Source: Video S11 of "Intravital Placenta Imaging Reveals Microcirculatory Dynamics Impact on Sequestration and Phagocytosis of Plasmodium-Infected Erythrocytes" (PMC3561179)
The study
The authors use two-photon microscopy in living, anaesthetised pregnant mice to film the surgically exposed placenta, and study maternal blood flow and the behaviour of malaria-infected erythrocytes in the labyrinth, the inner region of the placenta.

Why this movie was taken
It is part of the work on what happens to infected erythrocytes at the placental tissue. A BALB/c female mated to an actin-CFP C57Bl/6 male was infected on gestational day 13 with Plasmodium berghei ANKA-GFP and imaged on day 18. Blue/cyan is CFP+ fetal-derived placental tissue; green is GFP+ infected erythrocytes. Maternal blood spaces appear dark; fetal erythrocytes also lack CFP. The paper says a tissue strand called a "Coan-Burton bridge" divides the maternal blood space here. White arrows mark infected erythrocytes. Single panel, single focal plane, 1.8 s per acquired frame (frames are repeated in the file), printed clock 0.00 to 7.26 min. Scale bar 20 µm.

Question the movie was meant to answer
How do infected erythrocytes behave over several minutes near the placental tissue bordering the maternal blood spaces, and do their positions change?

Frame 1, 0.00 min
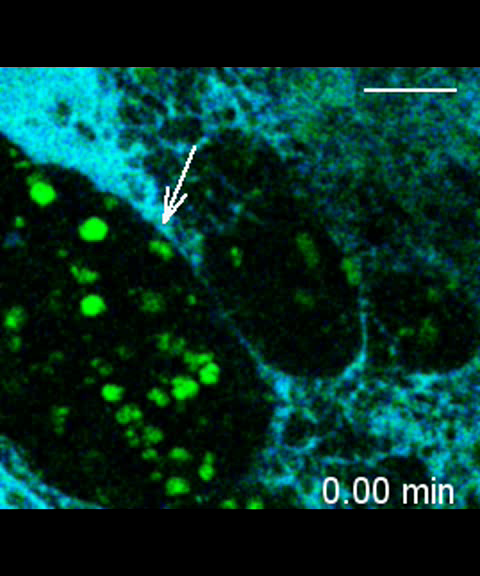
This is the labyrinth of the mouse placenta, where maternal blood flows without an endothelial lining and directly bathes fetal trophoblast. Nutrients and gases normally cross this thin layer to fetal capillaries, so slowed flow or cells held at its surface could impair exchange. CFP, inherited from the father, marks the fetal-derived tissue. The dark lumens it encloses here are maternal blood spaces, although small holes within the tissue could also be fetal capillaries, whose erythrocytes lack CFP.

Five days into infection, many GFP+ infected erythrocytes occupy the large blood space, while fewer and dimmer ones lie in the pockets beyond the thin CFP+ strand, the Coan-Burton bridge. The brightest are rounded and about 5–6 µm across, probably erythrocytes largely filled by mature parasites; dimmer, lumpy signals may be younger parasites or cells partly out of the focal plane. Their compact outlines exclude only very fast flow, because a cell this size is scanned in about a tenth of a second.

The arrowed infected cell lies close beside the trophoblast-lined border, but many others sit well out in the lumen. Proximity alone cannot show adhesion: the test is whether this cell holds its place over minutes while its neighbours move. Uninfected maternal erythrocytes are unlabelled, so any crowding by them is invisible.

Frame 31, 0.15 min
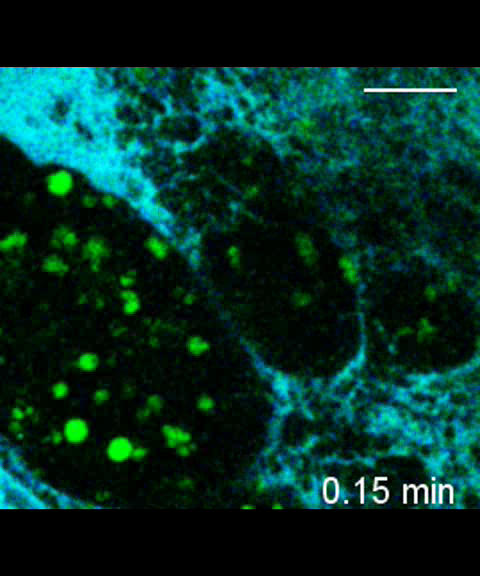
Maternal blood is flowing through the large space, fastest in its centre and slowest near the trophoblast border. Over 9 s, individual mid-lumen infected cells are hard to follow, but the population shifts together at roughly 8 µm/s, parallel to the border and toward the thick tissue. Nearer the wall, a bright rounded cell drifts about 12 µm along the border, and another beside the bridge creeps about 6 µm in a similar direction. Such a gradient is expected where drag at a wall slows blood.

The arrowed cell stays within about 1–1.5 µm of its position while neighbours pass, so something probably holds it at the trophoblast surface: adhesion, or trapping in a surface recess or very slow wall layer. Nine seconds cannot separate these.

Beyond the bridge, infected cells also stay put, but nothing visibly flows past them. That suggests a poorly perfused compartment, where stillness is weaker evidence of binding.

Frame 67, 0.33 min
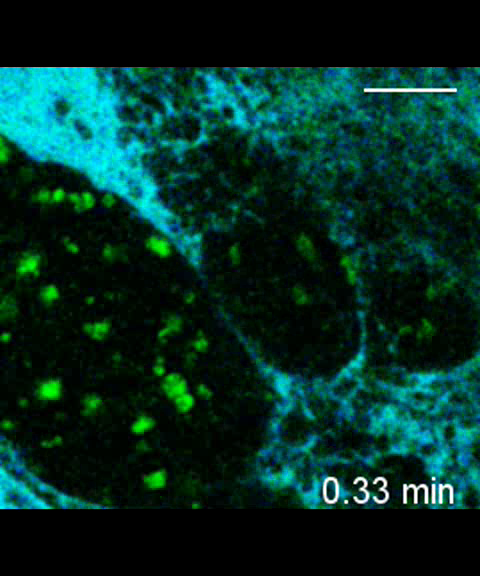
Maternal blood keeps moving along the trophoblast while the arrowed cell, near where the bridge joins the thick tissue, still holds its place to within about 1 µm. A GFP+ infected cell several micrometres off the bridge travels about 13 µm toward that junction in 11 s, roughly 1.2 µm/s, and ends almost exactly where another cell lay before. That site looks continuously occupied, but its occupants change, so it shows slow transit rather than adhesion.

This weakens the slow wall layer explanation for the arrowed cell: even at a third of its neighbour's speed, it should have moved about 4 µm. Binding or lodging in a recess now seems more likely. A smaller, dimmer infected cell farther along the same border also appears to stay put.

Mid-lumen cells still turn over between acquisitions. Beyond the bridge, infected cells keep their positions and only vary in brightness, probably through slight focal shifts, so that compartment still shows no evidence of flow.

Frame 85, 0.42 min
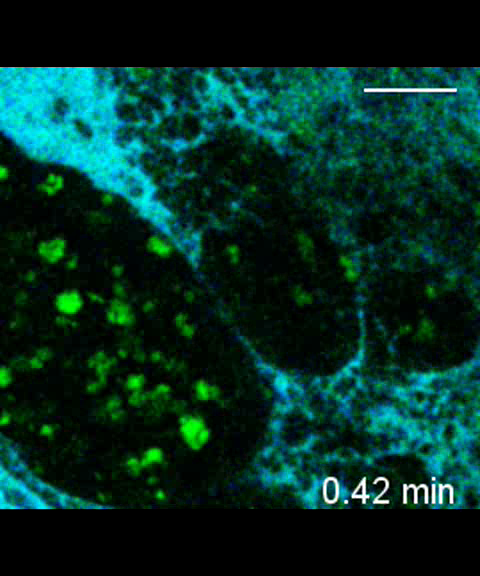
Maternal blood keeps carrying infected cells along the trophoblast while a few stay behind. A lobed infected cell near the thick border slides about 7 µm in 5.4 s, roughly 1.3 µm/s, and another off the bridge advances about 5 µm toward the junction. Both head the same way as earlier cells. Plausible matches in mid-lumen give over 5 µm/s, but identities there remain uncertain.

The arrowed cell, now followed for 25 s, moves less than 1 µm, and the small dim cell farther along the border also holds. Residence therefore differs between infected cells at the same surface, which favours local attachment or lodging over a general stall of wall flow. The lobed cell's several GFP+ bodies probably represent a dividing parasite or multiple infection; either way, being infected and near the wall is not enough to be held.

Beyond the bridge, infected cells remain in place, still without visible flow to test whether they are bound.

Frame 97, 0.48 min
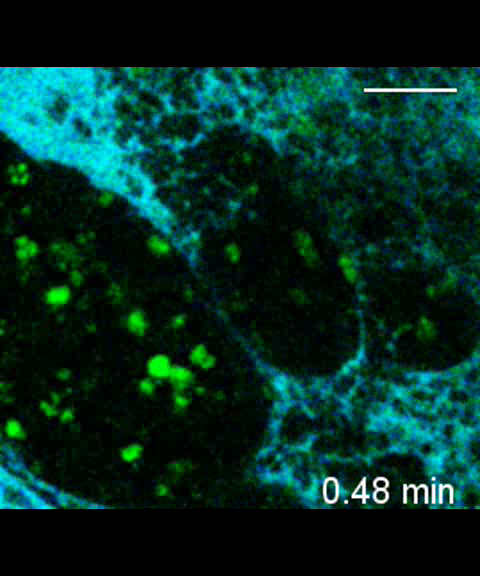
Maternal blood is shearing past the bridge, carrying infected cells faster the farther they lie from it. Over 3.6 s, the nearest one creeps only about 1.5 µm (0.4 µm/s), a two-lobed cell a little deeper advances about 7 µm (2 µm/s), and a probable match deeper still covers about 12 µm (3.3 µm/s). That is the gradient wall drag would produce.

The creeping cell is slower than cells here earlier, while the lobed cell along the thick border has sped up to about 2 µm/s. Flow has therefore not slowed everywhere; brief contact with the trophoblast or a slower local stream could explain the creep.

The lobed cell now shows several small GFP+ bodies clustered in a ring, fitting a segmenting schizont, though multiple infection remains possible. It still drifts freely, while the arrowed cell and the small dim cell hold position, so late-stage appearance alone does not predict retention. Cells beyond the bridge also stay put.

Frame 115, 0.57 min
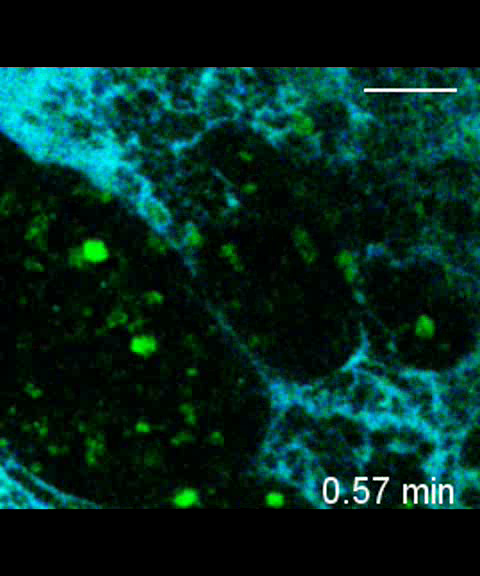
Maternal blood is still moving past the bridge, while the tissue itself has probably shifted slightly in depth. A small infected cell off the bridge travels about 7 µm toward the junction in 5.4 s (1.4 µm/s). A two-lobed cell lying closer to the far end of the bridge covers only about 2 µm in the first 3.6 s before dimming, so slow transit near the trophoblast is uneven. A probable match for a bright cell deeper in the lumen makes about 2.4 µm/s over the last step. The segmented cell at the thick border drifts out of view.

The arrowed cell holds position for most of the interval, then dims sharply in the last acquisition. That could mean detachment, but the CFP+ border and septa change profile at the same moment and an infected cell beyond the bridge brightens, so a focal shift is likelier. Whether it reappears at the same site will help decide. A GFP signal now clearer in the tissue at the junction, about 7 µm away, probably came into focus, though displacement of the arrowed cell cannot be excluded.

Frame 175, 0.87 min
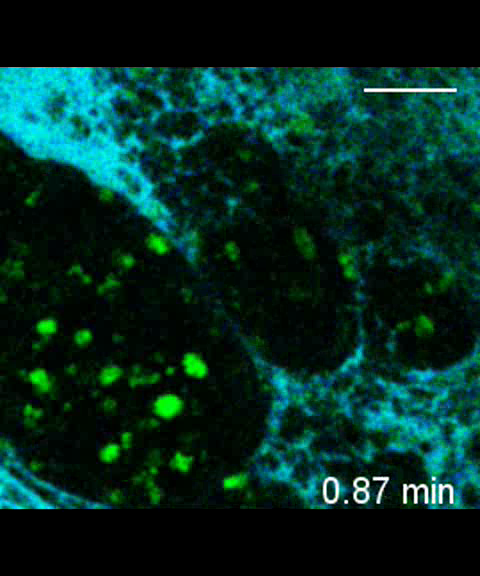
The arrowed infected cell is back at its old site beside the trophoblast, so the earlier dimming was a focal shift, not detachment. Its signal begins to recover at 0.63 min, stays within about 1 µm through 0.87 min, and is bright in the current frame. The GFP signal in the tissue at the junction is visible alongside it, so that signal is not the arrowed cell displaced.

Maternal blood has not stalled around it. One bright infected cell, probably the same one throughout, travels along the lumen side of the bridge toward the junction, covering roughly 14 µm from 0.75 to 0.87 min (about 2 µm/s), while mid-lumen cells still turn over. About 50 s of residence beside moving blood strengthens the case for attachment or lodging, though imaging cannot tell receptor binding from a recess.

The small dim cell farther along the border also holds. A faint signal near the bridge lingers from about 0.72 min, perhaps another briefly retained cell. Beyond the bridge, the main infected cells keep their places; extra signals there probably came into focus.

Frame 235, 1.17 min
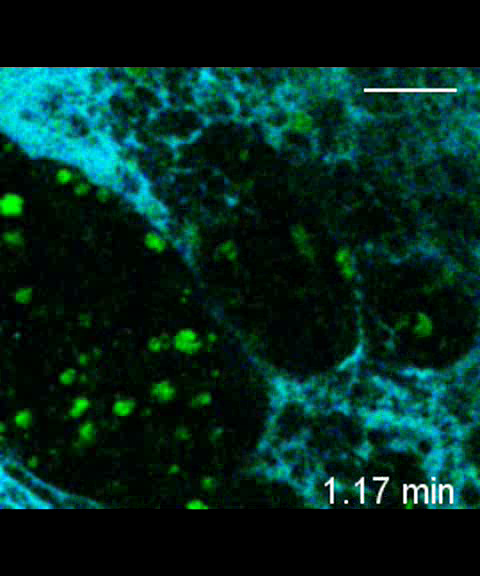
Maternal blood still streams past the trophoblast while the same few infected cells stay behind, so the arrowed cell has now held its site for about 70 s. Its shift of less than 1 µm matches a similar shift of the infected cells beyond the bridge, so it is probably slight tissue drift.

Along the thick border, a rounded infected cell travels about 10 µm in 9 s (1.1 µm/s), passing within several micrometres of the small dim cell without displacing it. That second holdout makes selective retention more convincing than a stalled wall layer, though receptor binding and lodging remain inseparable.

On the lumen side of the bridge, a lobed infected cell advances only about 0.8 µm/s from 0.96 to 1.17 min, slower than most earlier cells there. It lies several micrometres from tissue, so locally slower plasma flow or unseen neighbouring cells may explain this better than adhesion. Mid-lumen cells still turn over between acquisitions, so flow has not generally stopped. The faint signal near the bridge is again detectable at its site.

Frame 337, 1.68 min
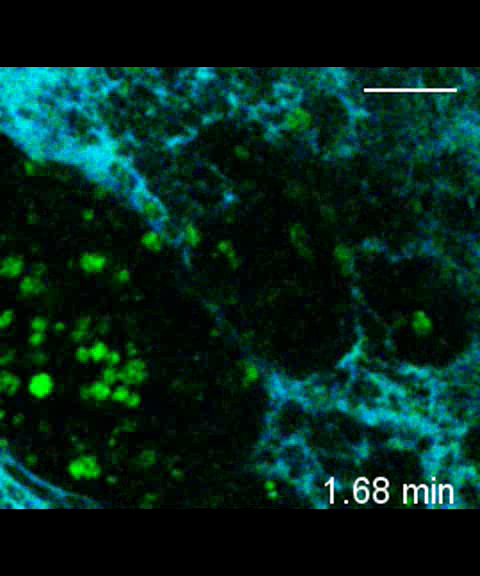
A second infected erythrocyte has been held on the lumen side of the Coan-Burton bridge, where its far end meets the thicker fetal tissue. No GFP+ cell is visible there at 1.17–1.32 min; one is present and newly arrowed at 1.35 min, within a single 1.8 s step, and remains through 1.68 min with only about 1 µm of movement. Stationary infected cells beyond the bridge show no matching change at its appearance, so arrival from passing blood is likelier than a focal shift, although its approach was not resolved and the tissue does drift slightly around this time.

Infected cells about 10–15 µm away still shift or disappear, so the nearby blood has not stopped. Twenty seconds cannot separate adhesion from settling in a sheltered corner. The first arrowed cell, roughly 36 µm away, remains held at about 100 s.

In mid-lumen, many small GFP+ bodies now span about 15 µm. They probably represent several closely spaced, multilobed or multiply infected cells; one snapshot cannot establish clumping or parasite release.

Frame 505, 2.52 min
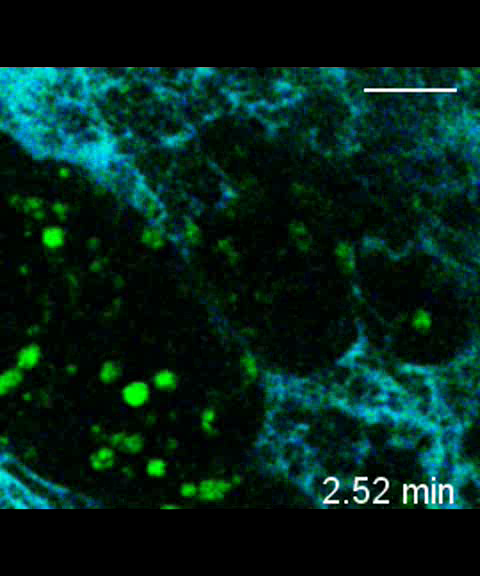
Passing maternal blood keeps renewing the infected cells in the large lumen, while the two arrowed sites along the trophoblast remain occupied. The first arrowed cell has now stayed for about 150 s. The second, at the far end of the Coan-Burton bridge, has stayed for about 70 s; its brightest point usually holds within 1–1.5 µm, and it sometimes appears elongated along the bridge. That suggests a tethered cell tilting or deforming, or a slight change in focus. Its persistence makes a chance pause less likely, but a sheltered corner could still hold it without receptor binding.

The mid-lumen group of many GFP+ bodies is gone by 1.80 min, so it was probably passing cells rather than a fixed clump.

Beyond the bridge, most infected cells also hold their places. One sits near the middle of a rounded pocket, several micrometres from visible CFP+ tissue. Stagnant or blocked blood explains this better than wall adhesion, although contact above or below the plane is possible.

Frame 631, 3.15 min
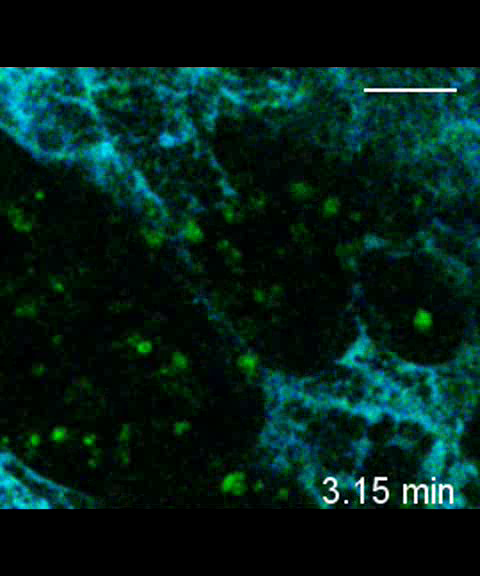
Passing blood has not dislodged the two arrowed infected cells from the trophoblast border: the first has now stayed about 190 s, within roughly 1–1.5 µm, and the second, at the far end of the Coan-Burton bridge, about 108 s. Infected cells in the large lumen are replaced repeatedly over the same interval, so the holdouts are not explained by a general stop in flow. Adhesion or sheltered lodging could still hold them.

At about 2.97 min the second cell changes from elongated to rounder and its brightest part moves about 2 µm along the bridge toward the junction. The CFP+ tissue does not move sideways then, but its profile changes slightly, and beyond the bridge some infected cells appear while one beside a septum fades. A changed optical section through the same cell is therefore likely, although a small slip along the surface in the direction of flow is possible. GFP+ cells in the lumen also become dimmer and sparser from about 2.9 min, probably for the same reason, so this does not show parasite clearance.

The infected cell within the rounded pocket still barely moves, consistent with stagnant blood there.

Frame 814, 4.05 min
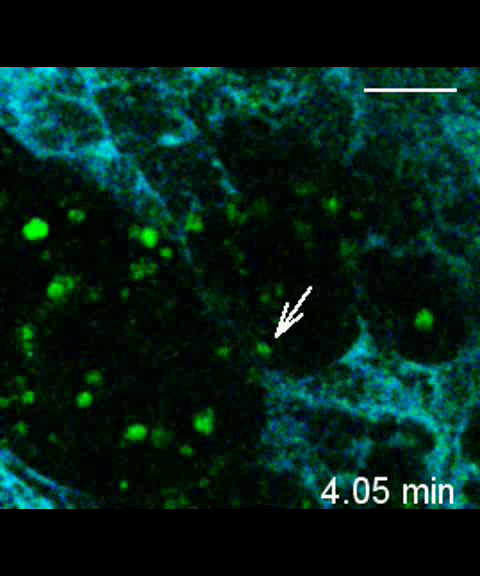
Maternal blood keeps renewing the infected cells in the large lumen, and retention at the second trophoblast site gives way abruptly. That cell holds at the far end of the Coan-Burton bridge through 3.96 min, about 157 s in all. One 1.8 s step later its site is almost empty, and the newly arrowed GFP+ cell lies about 3.5 µm away, across the line of the bridge rather than along the lumen stream. The CFP+ tissue does not move sideways, so whole-tissue drift does not explain this. The held cell has probably slipped past a flexible or discontinuous strand, but the tissue profile also changes slightly at that moment, so refocusing onto a different cell remains possible.

The first site stays occupied, now for about 243 s. Its signal becomes brighter and rounder, and a small GFP+ body appears about 4 µm away from 3.60 min. This could reflect focus, or new arrivals, so unbroken identity is less certain. Another small infected cell comes to rest on the lumen side of the bridge by 3.93 min, about 5 µm off the strand.

The lumen's bright cells are plentiful again by about 3.6 min, confirming that its earlier sparseness was not clearance.

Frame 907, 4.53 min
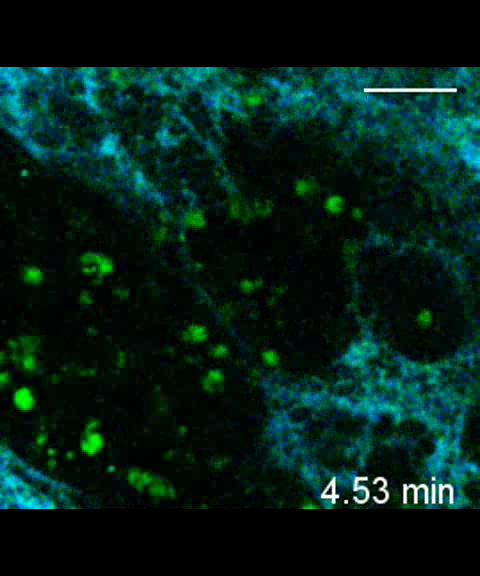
The first holdout has probably left the trophoblast border and crossed the Coan-Burton bridge. Between 4.08 and 4.11 min the bright rounded cell leaves its site after about 245 s, and a lobed GFP+ cell lies 5–6 µm away. It then creeps along the strand, stretched by 4.29 min, opposite to the direction in which lumen cells pass, so it is not simply washed off. Unseen at 4.38 min, an arrowed cell appears just beyond the strand at 4.41 min, is 4 µm farther on at 4.44 min, and has settled by 4.47 min. These sites held no such cell before. Passage through a gap fits this sequence, although the squeeze itself is unseen and the small neighbour may be the cell that moved. GFP signal partly returns at the old site from 4.20 min, so a second infected cell may share it.

The second arrowed cell stays beside the bridge, shifting about 2 µm. On the lumen side, a lobed cell slows almost to a stop from 4.20 min, about 5 µm from the small resting cell, while mid-lumen cells still move at about 8 µm/s. Crowding by unlabelled cells or sheltered flow may hold both.

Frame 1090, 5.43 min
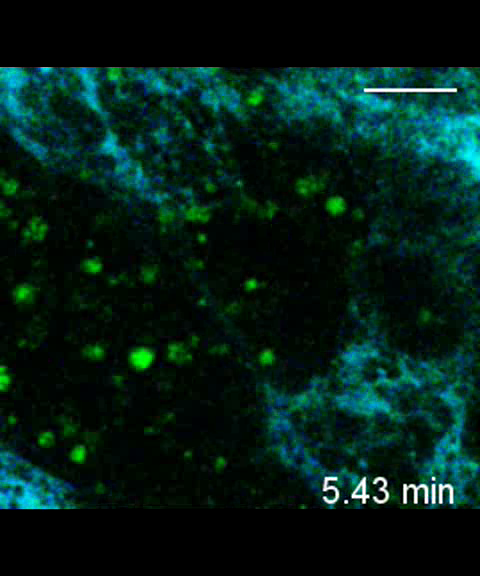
Maternal blood in the large lumen begins to slow while infected cells beside the Coan-Burton bridge stay parked. Mid-lumen cells move together at about 8 µm/s early in this interval and about 5 µm/s by its end. The CFP+ profile also changes slightly near 4.8 and 5.3 min, so part of this could be a shift toward slower layers.

The relocated cell at the far end of the bridge now moves only about 1 µm, after roughly 85 s in this position. It and the cell that settled beyond the strand by 4.47 min both lie where no flow is visible, so their stillness says little about binding. If they came from the lumen side, they exchanged retention beside moving blood for a nearly stagnant space.

On the lumen side, the slowed lobed cell stays near its place until 4.83 min, then drifts onward about 4 µm and is lost by 5.01 min, so its pause was temporary. The small cell near it remains, now for about 90 s, though dimmer. A small GFP+ body appears near the junction by 5.04 min and persists, but the rounded pocket's infected cell fades over the same period, so the focal plane could have revealed it.

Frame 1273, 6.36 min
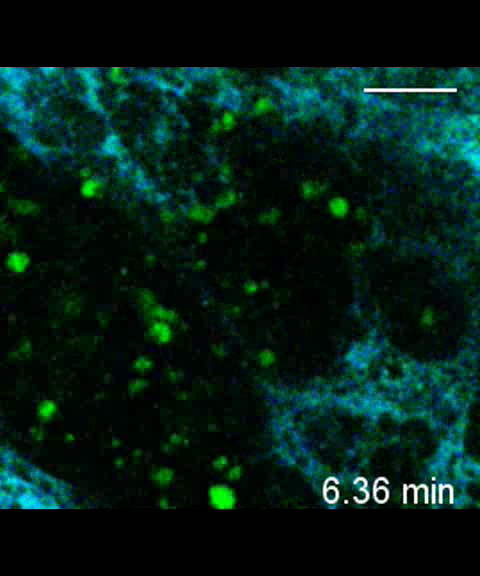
Maternal blood in the large lumen continues to slow, and an infected cell comes to rest at the thick trophoblast border. Mid-lumen cells now move at about 4 µm/s, roughly half their earlier speed, and some can be followed from one acquisition to the next. The CFP+ profile is nearly constant, so a real fall in perfusion is likelier than a focal shift; its cause lies outside the view.

A bright, lobed cell reaches the border by 5.88 min. A second infected cell lies against it at 5.94–6.03 min and then moves on, while the first creeps only about 1.5 µm from 6.06 to 6.36 min, 3–4 µm from a much smaller GFP+ body. Retention therefore still differs between neighbours, but weaker shear could now help cells stay. An adhesive patch or a sheltered recess would look the same.

The cell at the far end of the Coan-Burton bridge remains within 1 µm, now for about 140 s since its relocation. Infected cells beyond the bridge also stay put.

Past the junction, near the fetal tissue, several GFP+ bodies appear by 5.82 min, and at least one remains through 6.36 min. They may have entered through a connected blood space, but their approach is unseen.

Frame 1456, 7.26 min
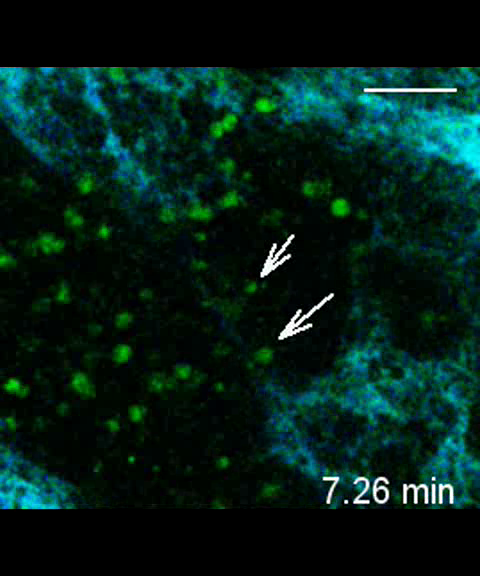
Two infected cells remain parked beside the Coan-Burton bridge while blood in the large lumen, still moving, has slowed further. Lumen cells now travel at about 2.5–4 µm/s, less than half the speed early in the movie, with little change in the tissue section.

Both arrowed cells move less than 1 µm in 54 s. The lower has stayed about 195 s since relocating, and the upper about 167 s since settling. The faint CFP+ strand suggests that both lie on its far side, where no flow is visible. The lower lies close to the strand, but the upper sits several micrometres from visible tissue, so stagnant blood could hold it without binding.

At the thick border, the bright lobed arrival shrinks and dims by about 6.57 min, but GFP signal keeps the same place within about 1 µm to the end. The cell may have turned or moved in depth, or left its smaller neighbour behind, so 80 s of occupation does not prove one held cell. The GFP+ group past the junction also leaves a lasting signal.

Infected cells thus pass, stay for minutes or relocate. The strongest evidence for retention remains the first holdout beside moving blood; its later passage across the bridge is probable, though the crossing itself was not resolved.

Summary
In the mouse placental labyrinth, maternal blood directly bathes CFP+ fetal trophoblast, so infected erythrocytes can touch the exchange surface. Blood carries mid-lumen GFP+ cells at about 8 µm/s for the first five minutes, while cells near tissue often move at only 1–2 µm/s (0.15–0.87 min), as wall drag predicts. From about 5.1 min the lumen slows to roughly 3–4 µm/s. A few cells resist the flow. The first arrowed cell holds its trophoblast site, allowing for about 2–3 µm of gradual tissue drift, for roughly 245 s and leaves by 4.11 min. A second appears at the far end of the Coan-Burton bridge at 1.35 min, stays to 3.96 min, and one 1.8 s step later a GFP+ cell lies about 3.5 µm away, across the bridge line. Two arrowed cells remain beyond the strand, nearly still, at 7.26 min. Cells there mostly stay put without visible flow, so their blood is probably stagnant. Changing CFP+ outlines show intermittent focal shift, so identities are not certain.

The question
The movie answers partly. Infected cells do not all behave alike: most pass, some stay beside fetal tissue for minutes, and some held cells later change position. Retention is clearest for the first arrowed cell, present at 0.00, 0.48 and 1.68 min while lumen cells change; its site is still occupied at 4.05 min. Position change is clear at both sites: the second site empties between 3.96 and 3.99 min, and the first bright cell gives way to a lobed cell that creeps along the bridge (4.11–4.35 min), after which a cell appears beyond it (4.41 min) and settles (4.47 min). Crossing of the bridge is the likeliest reading, but the passage was not resolved and refocusing onto other cells could contribute. One plane and unlabelled neighbours cannot distinguish receptor binding from lodging.

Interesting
1. Maternal flow differs in space and time. Cells beyond the bridge barely move, including one in the middle of a rounded pocket (1.68, 4.05 min), and the large lumen itself slows by more than half after 5 min while the tissue section changes little (5.52–7.05 min). Low flow could retain parasites without adhesion and limit local exchange. Confident about slowing in this plane; cause unknown. Test with injected fluorescent dextran, labelled uninfected erythrocytes and z-stacks, including uninfected pregnancies.

2. Late-stage-looking cells are not necessarily retained: a ring of GFP+ bodies, possibly a segmenting schizont, drifts along the border at 0.48 min. *P. berghei* ANKA schizonts are known to sequester in other organs, but multiply infected reticulocytes are easily confused with them [PMC2947991]. Moderately confident about drift, less about stage. Test with membrane and DNA dyes, relating residence time to stage.

3. Infected cells probably slip through or around the bridge (3.99 and 4.11–4.47 min), suggesting a gap or flexible strand linking flowing and stagnant spaces. The first moves opposite to the lumen stream before crossing, so it is not simply washed off. Moderate confidence, because the squeeze was unseen. Test with rapid volumetric imaging of photoconverted parasites, then electron microscopy of the same bridge.

